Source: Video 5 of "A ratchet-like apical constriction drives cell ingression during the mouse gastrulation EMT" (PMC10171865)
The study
The authors film live mouse embryos at about E7.5, cultured ex utero, to follow epiblast cells at the primitive streak, the region where cells leave the epithelial layer to form mesoderm. They outline cells by computer and measure their apical surfaces over time.

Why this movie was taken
It shows one cell at the streak followed with every measurement side by side. The embryo carries a ZO-1-GFP knock-in reporter, which marks tight junctions and so outlines the apical surface; no mutation or treatment is mentioned. Images are projections of confocal z-stacks. Six panels show the same field: ZO-1-GFP (grey, red dot apparently marking the followed cell); segmentation (white outlines, followed cell blue); apical surface area (colour scale 0 to 70 µm²); surface elongation and orientation (red bar); elongation index (scale 0 to 0.7; by definition 0 is round, 1 a line); and junction number (one colour per count, 2 to 8-9). Frames are 5 min apart, 0 to 95 min on the printed clock. No scale bar is visible.

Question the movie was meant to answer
How do the apical area, shape, orientation and number of junctions of a single cell at the primitive streak behave over time?

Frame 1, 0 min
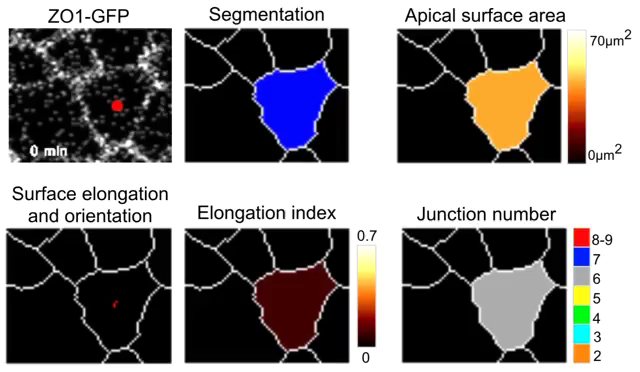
The mouse epiblast is a single-layered, pseudostratified epithelium whose cells are joined around their apices by tight junctions. ZO-1, the scaffold that links those junctions to cortical actin, outlines each apical surface here. At the primitive streak, cells leave this layer to form mesoderm. From other work, the basement membrane there breaks down first; cells then constrict their apex and delaminate basally (PMC7616279). Actomyosin probably drives the constriction, while neighbours must close over the gap to keep the sheet sealed. This movie follows only the apical face of one cell, asking whether its area, shape, orientation and junctions change steadily or in steps; basal events are out of view.

At the start the cell is still fully integrated in the epithelium. Its apex is broad, about 42 µm², and ZO-1 runs around it as a grainy, uneven but traceable border. It has six junctions, a usual number in a packed epithelial sheet. Its elongation index is low, about 0.1, and the orientation bar is tiny, so no strong directional pull is shaping the apex and its axis means little yet. Nothing in this frame shows whether the cell is already committed to leave; a single time point cannot reveal constriction.

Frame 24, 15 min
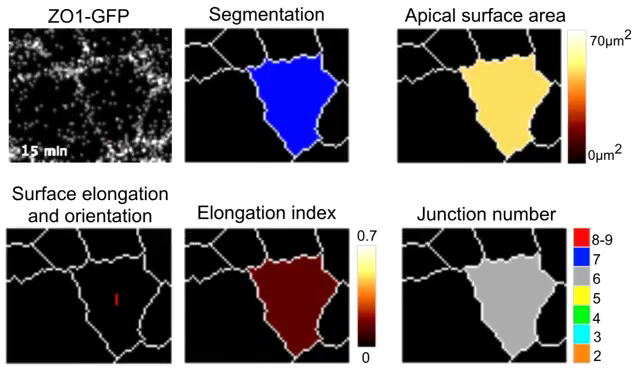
The cell is not constricting yet: its apex widens modestly, from about 42 to 48 µm², with more than half of the gain in the first 5 min, then slows. Either its own apical actomyosin relaxes, letting the surface spread, or contracting neighbours stretch it; without a myosin signal these can't be separated. A nucleus rising toward the apex, as happens before division in pseudostratified epithelia, could also widen it, but the nucleus is unlabelled.

The apex also becomes slightly less round. Its elongation index rises to about 0.15 by 10 min and eases a little by 15, as the cell draws out toward its narrow end. The short edge there does not collapse: it roughly doubles in length and tilts into the flank, so this contact grows while the end sharpens. A neighbour beside it now bows into the cell's flank, so local tension is probably uneven. The count holds at six, showing no net loss of junctions, though a partner swap could be hidden. ZO-1 is faint and grainy along parts of the border, so small outline shifts are uncertain.

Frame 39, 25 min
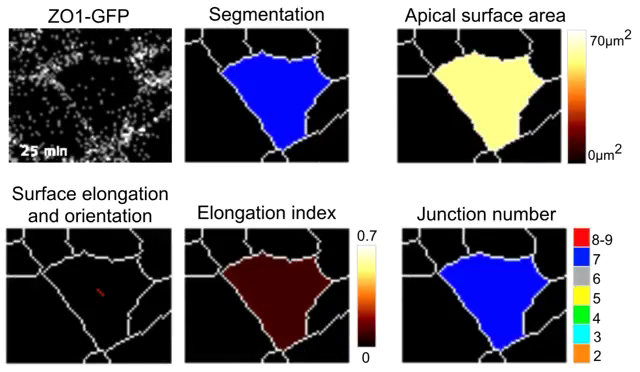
The cell is still enlarging its apex, and does so in a step: area holds near 48 µm² until 20 min, then rises to about 55 by 25 min, roughly a third above the start. The corner beside its upper-left neighbours advances outward while the short border separating two of them shrinks almost to a point. Contracting neighbours may be pulling on this corner, or the cell's own medial actomyosin may have relaxed, as in pulsed constriction in other epithelia; without a myosin signal, neither is shown.

The apex gains a seventh junction in the same 5 min, probably with a small cell now wedged against its narrow tip, though the near-collapsed border could also add a contact. So neighbours are exchanging around a cell that is not yet losing junctions. Because ZO-1 is faint there, one frame of seven is provisional. Elongation eases to roughly 0.1 as widening rounds the apex, so the turning axis means little.

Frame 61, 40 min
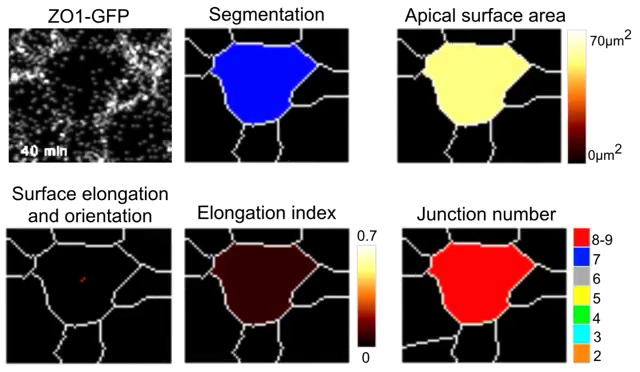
The cell has stopped expanding but is still gaining contacts. Its apex peaks at about 56 µm² at 30 min and stays between 52 and 56, so the earlier enlargement was a step followed by a plateau, and constriction has not begun.

The junction count enters the 8–9 class by 30 min and stays there; the outlines show eight. At the left corner, the border that had collapsed almost to a point opens into a short new edge with the neighbour beyond it, as in a T1-type exchange. That edge shortens steadily, from about 2 to 1.3 µm by 40 min, so the contact may not last. The small cell at the narrow tip now shares a broad edge through three frames, which supports the provisional seventh junction.

As this tip blunts and draws back, the apex rounds up: elongation rises slightly to about 0.15 at 30 min, then falls below 0.1. Tension around the cell is probably becoming more even, or neighbours are spreading into the tip's place. Neither force is visible, and the faint ZO-1 leaves the exact edges uncertain.

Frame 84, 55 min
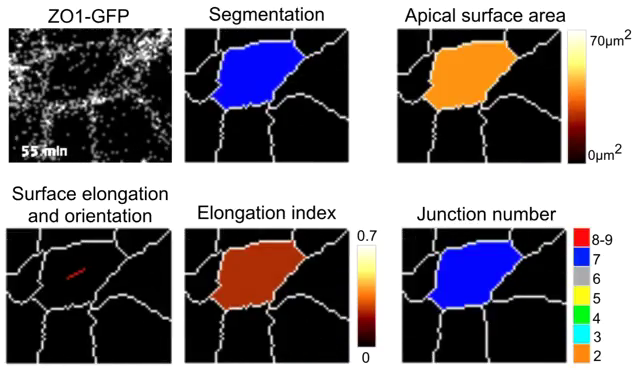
The cell has begun to shrink its apex, which falls from about 54 to 37 µm² in 15 min, already slightly below its starting size. It shrinks in every 5-min interval without rebounding, by about 5, 4 and then 7 µm², so the rate varies but there is no real pause. This fits apical actomyosin contraction, though sampling is too coarse to resolve individual pulses and neighbours pressing in could do the same. A reversible fluctuation is still possible.

Shrinkage is strongly directional. The apex keeps its length along the new long axis, about 9 µm, while its width falls by about 30%. The narrow tip retracts, the neighbour beyond it takes up the space, and elongation jumps from below 0.1 to above 0.2 between 45 and 50 min, then holds. The long axis runs roughly parallel to the flank where ZO-1 is densest, perhaps a border under tension.

Junctions switch between seven and the 8–9 class, ending at seven. The short left-hand contact closes by 45 min, so it was transient; another tiny contact at the cell's upper-left corner at 50 min is gone by 55. With such short edges and faint ZO-1, these swings are uncertain.

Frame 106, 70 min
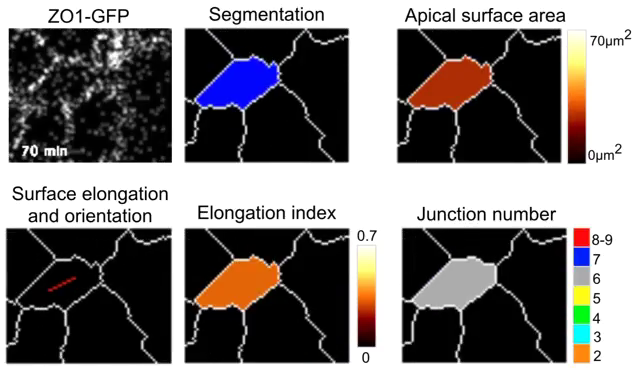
The cell is now constricting well below its starting size: its apex falls from about 37 to 24 µm². It does so in steps, shrinking to 30 µm² by 60 min, barely changing to 65, then shrinking again by 70. This is the first near-pause since shrinkage began, and the apex does not rebound during it. That resembles ratcheted actomyosin constriction, in which contractions are stabilised instead of relaxing, as in the fly ventral furrow (PMC4445457), and makes apical exit more likely, though myosin and basal movement remain unseen.

Shrinkage is still anisotropic. The short axis falls by about 28% and the long axis by about 13%, while the long axis barely turns. Elongation rises to almost 0.3 at 60 min, eases to about 0.25 during the pause, then passes 0.3 with the second drop. The cell is therefore narrowing mainly across that axis, perhaps because borders contract unequally or neighbours resist shortening along its length. One long flank has straightened by 70 min, consistent with tension, although ZO-1 is patchy there.

The junction count drops to six by 60 min and stays there, a more convincing net contact loss than the previous flicker, but only back to the starting number.

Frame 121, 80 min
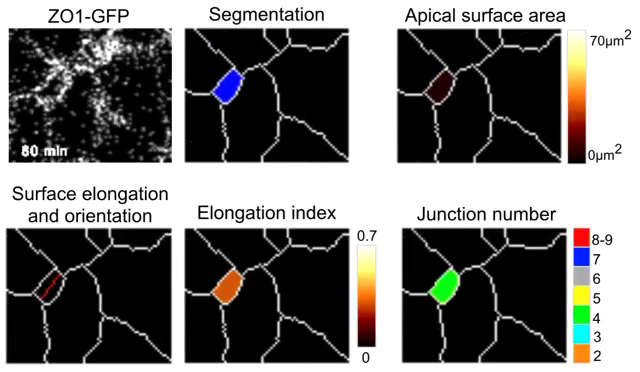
The cell is now rapidly closing its apex and disengaging from neighbours, making apical exit the likeliest outcome. Area falls from about 24 to 14 µm² by 75 min, then to about 4 by 80. At about 2 µm² per min this is the fastest loss so far, with no pause visible at 5-min sampling.

Contact loss lags behind area loss: six junctions persist while the apex nearly halves, then two disappear by 80 min. At the upper-right end, the neighbours above and below meet along a new border, cutting the neighbour beyond that end off from the cell, as in a T1 exchange; at the opposite tip, a short contact collapses. Neighbours thus close the surface as the cell withdraws, which would keep the epithelium sealed.

Elongation stays near 0.3 while the axis turns by about 30 degrees, and both long and short axes more than halve, so the cell is now shortening as well as narrowing. ZO-1 becomes denser around the shrinking apex, from about level with other borders to about 1.5 times as bright, while the total signal around the perimeter falls. Junctional material crowding into less perimeter is therefore enough to explain it, although local recruitment cannot be excluded in images this noisy. Basal movement remains unseen.

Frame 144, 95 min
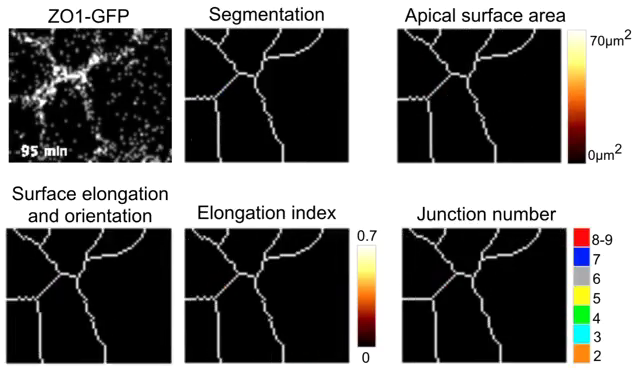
The cell completes its apical exit, and its neighbours seal the surface over it. By 85 min it drops from four junctions to two, leaving a tiny lens held between just two neighbours. Area loss slows as this happens: the apex holds at roughly 2 µm² through 90 min, then disappears by 95. The two neighbours now meet along one short border where the cell had been, and ZO-1 there stays denser than on borders farther away, with no resolvable gap. The tight-junction belt probably zips shut as the apex withdraws, preserving the barrier.

Elongation rises slightly to about 0.33 at 85 min, then falls to roughly 0.23 as the remnant rounds up, although so small an apex makes shape and contact counts uncertain.

Overall, the apex expanded, then shrank at an uneven rate while contacts fluctuated before their final loss. Ingression into mesoderm is the likely outcome at the streak, but basal movement is unseen and death with extrusion is not formally excluded.

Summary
The mouse epiblast is an epithelial sheet sealed apically by ZO-1-rich tight junctions. A cell leaving at the streak must give up its apex without opening the sheet. This cell first enlarged its apex, from about 42 µm² at 0 min to a peak near 56 at 30 min, and gained contacts, rising from six to eight as its neighbours rearranged. From 40 min it shrank at an uneven rate, to about 37 µm² by 55 min, 24 by 70 and 4 by 80, without rebounding. Until 70 min it narrowed mainly across one axis: width halved while length fell little. Uneven shrinkage that holds fits ratcheted actomyosin constriction known from the fly (PMC4445457), though myosin is unlabelled. Six junctions persisted from 60 to 75 min, then fell to four at 80 and two at 85, as neighbours met across the space. By 95 min no measurable apex remained, only a border between two neighbours, with no resolvable gap. Ingression is likely, but basal movement was not seen.

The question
The movie answers clearly for apical area, and partly for the other measures. Area rises (0–25 min), plateaus (to 40 min), then falls in every interval, with one near-pause at 60–65 min and the fastest loss, about 2 µm² per min, at 70–80 min. Elongation stays at or below about 0.15 until 45 min, then lies between about 0.22 and 0.33 during constriction, with fluctuations. Orientation means little while the cell is nearly round; the axis is fairly steady from 50 to 70 min and turns by 80. Its relation to the embryo's axes is not shown. Junctions fluctuate between six and eight before falling to two. Faint ZO-1, 5-min sampling and a single cell limit precision and generality.

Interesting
1. The cell enlarges its apex by about a third and gains contacts before constricting. This could be relaxation before exit, stretching by contracting neighbours, or ordinary fluctuation. In another movie of the study, at least two tracked cells also enlarge, close to twofold, before shrinking, while others shrink without it, so expansion is recurrent but not required. Its link to exit is not shown. Aligning many exiting and staying cells, with a myosin reporter and laser cuts of neighbouring borders, would test it.

2. Contact loss lags area loss here: six junctions persist while the apex falls to about 14 µm², then four are lost within 10 min. Exchange may become easy only once borders are very short. This may not be general: the cell in another movie of the study loses contacts more gradually, down to about three by a similar area. Small contacts are also hard to segment. Faster, higher-resolution imaging, with local optogenetic inhibition of myosin, could test whether shrinkage drives the exchanges.

3. ZO-1 becomes about 1.5 times denser around the closing apex than on other borders, and stays dense at the closure site at 95 min; dense ZO-1 spots also mark closing apices in another movie of the study. Because the total around the perimeter falls, crowding could explain it without recruitment, but the noisy, display-scaled images cannot settle this. Total ZO-1 per border could be quantified in raw data, turnover measured by FRAP, and leakage tested with an apical dye.

